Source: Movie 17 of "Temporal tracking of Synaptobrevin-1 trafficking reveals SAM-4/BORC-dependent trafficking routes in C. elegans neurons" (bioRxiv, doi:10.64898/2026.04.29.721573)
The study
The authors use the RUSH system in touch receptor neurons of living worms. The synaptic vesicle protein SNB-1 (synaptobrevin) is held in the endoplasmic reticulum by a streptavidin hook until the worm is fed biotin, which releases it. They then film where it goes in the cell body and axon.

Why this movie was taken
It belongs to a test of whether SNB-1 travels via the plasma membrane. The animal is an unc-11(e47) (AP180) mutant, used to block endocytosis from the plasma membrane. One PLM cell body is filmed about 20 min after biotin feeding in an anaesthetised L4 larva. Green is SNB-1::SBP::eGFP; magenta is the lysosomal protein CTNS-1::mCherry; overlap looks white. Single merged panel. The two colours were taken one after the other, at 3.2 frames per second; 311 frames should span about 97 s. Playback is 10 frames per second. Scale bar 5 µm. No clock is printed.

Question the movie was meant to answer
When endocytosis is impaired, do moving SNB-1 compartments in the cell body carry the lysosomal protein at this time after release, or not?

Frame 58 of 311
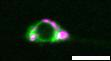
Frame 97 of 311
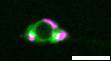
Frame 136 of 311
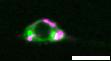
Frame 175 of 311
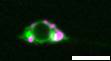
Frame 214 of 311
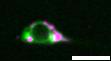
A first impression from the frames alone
SNB-1 carriers without visible CTNS-1 leave the soma although AP180 is lost. Seen: faint SNB-1 spots run outward along the process at about frames 44-70 and 188-208, with a less certain run at 242-250, and no CTNS-1 travels with them. Known: in wild-type PLM, moving CTNS-1 compartments in the process often carry another vesicle protein, SNG-1 (PMC11081264, cited in the notes). Inference: 20 min after release some SNB-1 already exits in carriers that either sorted away from lysosomal protein in the soma or never met it. That would be a parallel exit route, separate from any shared SNB-1/CTNS-1 compartment. The spots are near the noise, so a little CTNS-1 could be missed.

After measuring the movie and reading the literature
Early vesicles leave the neuron's body without AP180
In one worm neuron lacking the endocytosis protein AP180, four faint spots of newly released synaptic vesicle protein clearly ran out into the nerve process with no visible lysosomal protein, but the source paper already reports this early route and the compressed movie cannot exclude small amounts of lysosomal protein.

First, the missing test: true absence of CTNS-1 needs raw channels, which are not available. Spots injected at this brightness and recompressed changed colour little when magenta was added, so this check went against reading absence from the movie. What follows concerns four carriers in one unc-11 cell.

The PLM neuron lacks AP180 and was filmed about 20 min after SNB-1 was released from the ER. The movement is real. A drift-following kymograph shows outward tracks in frames 44-70 and 191-208, the latter being three carriers at about 0.8, 1.1 and 2.4 µm/s. For all four, none of about 300 reversed paths in the same strip was as bright. The best automatic outward lines beat every inward and background line. The run at 242-250 is marginal, and one at 18-37 is not significant. The soma drifts slowly the other way.

Red rises slightly along the tracks. Green-only Movie 7 behaves the same: 23 tracks give a median red/green of 0.40, range 0.25-0.61, and the four here are 0.27-0.60. Compression explains the red, although the 44-70 track sits at the upper edge. CTNS-1 is plainly visible when it enters the process base at 120-136 and 250-278. So 'no visible CTNS-1' is right and 'no CTNS-1' is an inference.

The best explanation is the early lysosome-independent export route. All three wild-type movies tested at 20 min show outward tracks, weakly in Movie 3. Movie 2, before biotin, shows none above background, though it is short. This movie cannot say whether carriers were sorted away from lysosomal protein or never met it, nor exclude surface retrieval without AP180.

The paper already makes the point. Its abstract describes an early outward population without lysosomal overlap. Figure 2A, B shows it in wild-type axons, with one exception plotted; S2D has one exception for LMP-1, and S2E shows no tracks at 0 min. Figure 1C reports none in the unc-11 soma at 20 min. S3A, B shows unchanged unc-11 axonal flux, and the Discussion concludes that early vesicles enter the axon directly. S3D shows what looks like this same cell. Only two-colour tracks in the unc-11 process are missing. Earlier work found that most SV carriers in PLM processes lack lysosomal proteins, while nearly all CTNS-1 compartments carry SNG-1 (PMC11081264), so the reader's contrast is overstated.

The sighting is sound but expected.

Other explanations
1) Carriers hold CTNS-1 below detection: about 15% for at least one of four. Injected moving spots show colour is poorly kept: at JPEG quality 75 R/G goes only from 1.02 to 1.07 with equal magenta; at 85 from 0.68 to 1.05. The simulation missed the real leakage of 0.4, so it gives no calibrated limit. Raw channels are needed. 2) Noise or compression blocks: rejected for four tracks, open for 108 and 242-248. 3) Soma or focus movement: under 5%, spots cross 3-4 µm while the soma drifts slowly the other way. 4) SNB-1 leaked before biotin: about 5%; absent at 0 min in wild type (S2E; Movie 2, short), but no unc-11 0-min control was found. 5) Carriers retrieved from the surface by an AP180-independent path: under 10% (inference); normal flux in unc-11 argues against, but one endocytic mutant cannot exclude it.

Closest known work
Nearest: the source preprint (opened), same route, reporters and mutant; its two-colour axon data are wild type and its unc-11 axon data single colour. PMC11081264 (opened, passages): in PLM, SV protein carriers largely exclude lysosomal proteins and a small share carry them, while nearly all CTNS-1 compartments carry SNG-1; steady state, no timed release; the passages read do not concern unc-11. PMC9894587 (opened, passages): RUSH and HaloTag labelling of synaptotagmin 1 and synaptobrevin 2 in rodent neurons shows direct axonal delivery and then the presynaptic plasma membrane; no lysosomal marker in the passages read. PMC7478246 (opening of abstract only, not opened): SV precursors and lysosomes move by different mechanisms in mammalian axons. Left as new: only the two-colour view in one unc-11 process.

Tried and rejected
Red rise on the tracks as CTNS-1 cargo: not needed, as green-only Movie 7 gives the same ratio. Runs at 18-37 (P = 0.08), 108 and 242-248 (P = 0.036) as firm carriers: not accepted. Background-strip null: too lenient because the process strip is noisier (1.43 against 0.9), so replaced by reversed paths. JPEG quality from coefficient steps: not recoverable. Injection detection limit: codec not matched, and it went against reading CTNS-1 absence. Movie 2 as a 0-min control: supportive but short, with a faint process. Not run: raw-channel kymographs, unc-11 at 0 min, simultaneous two-colour imaging, AP-3 or unc-104 mutants.

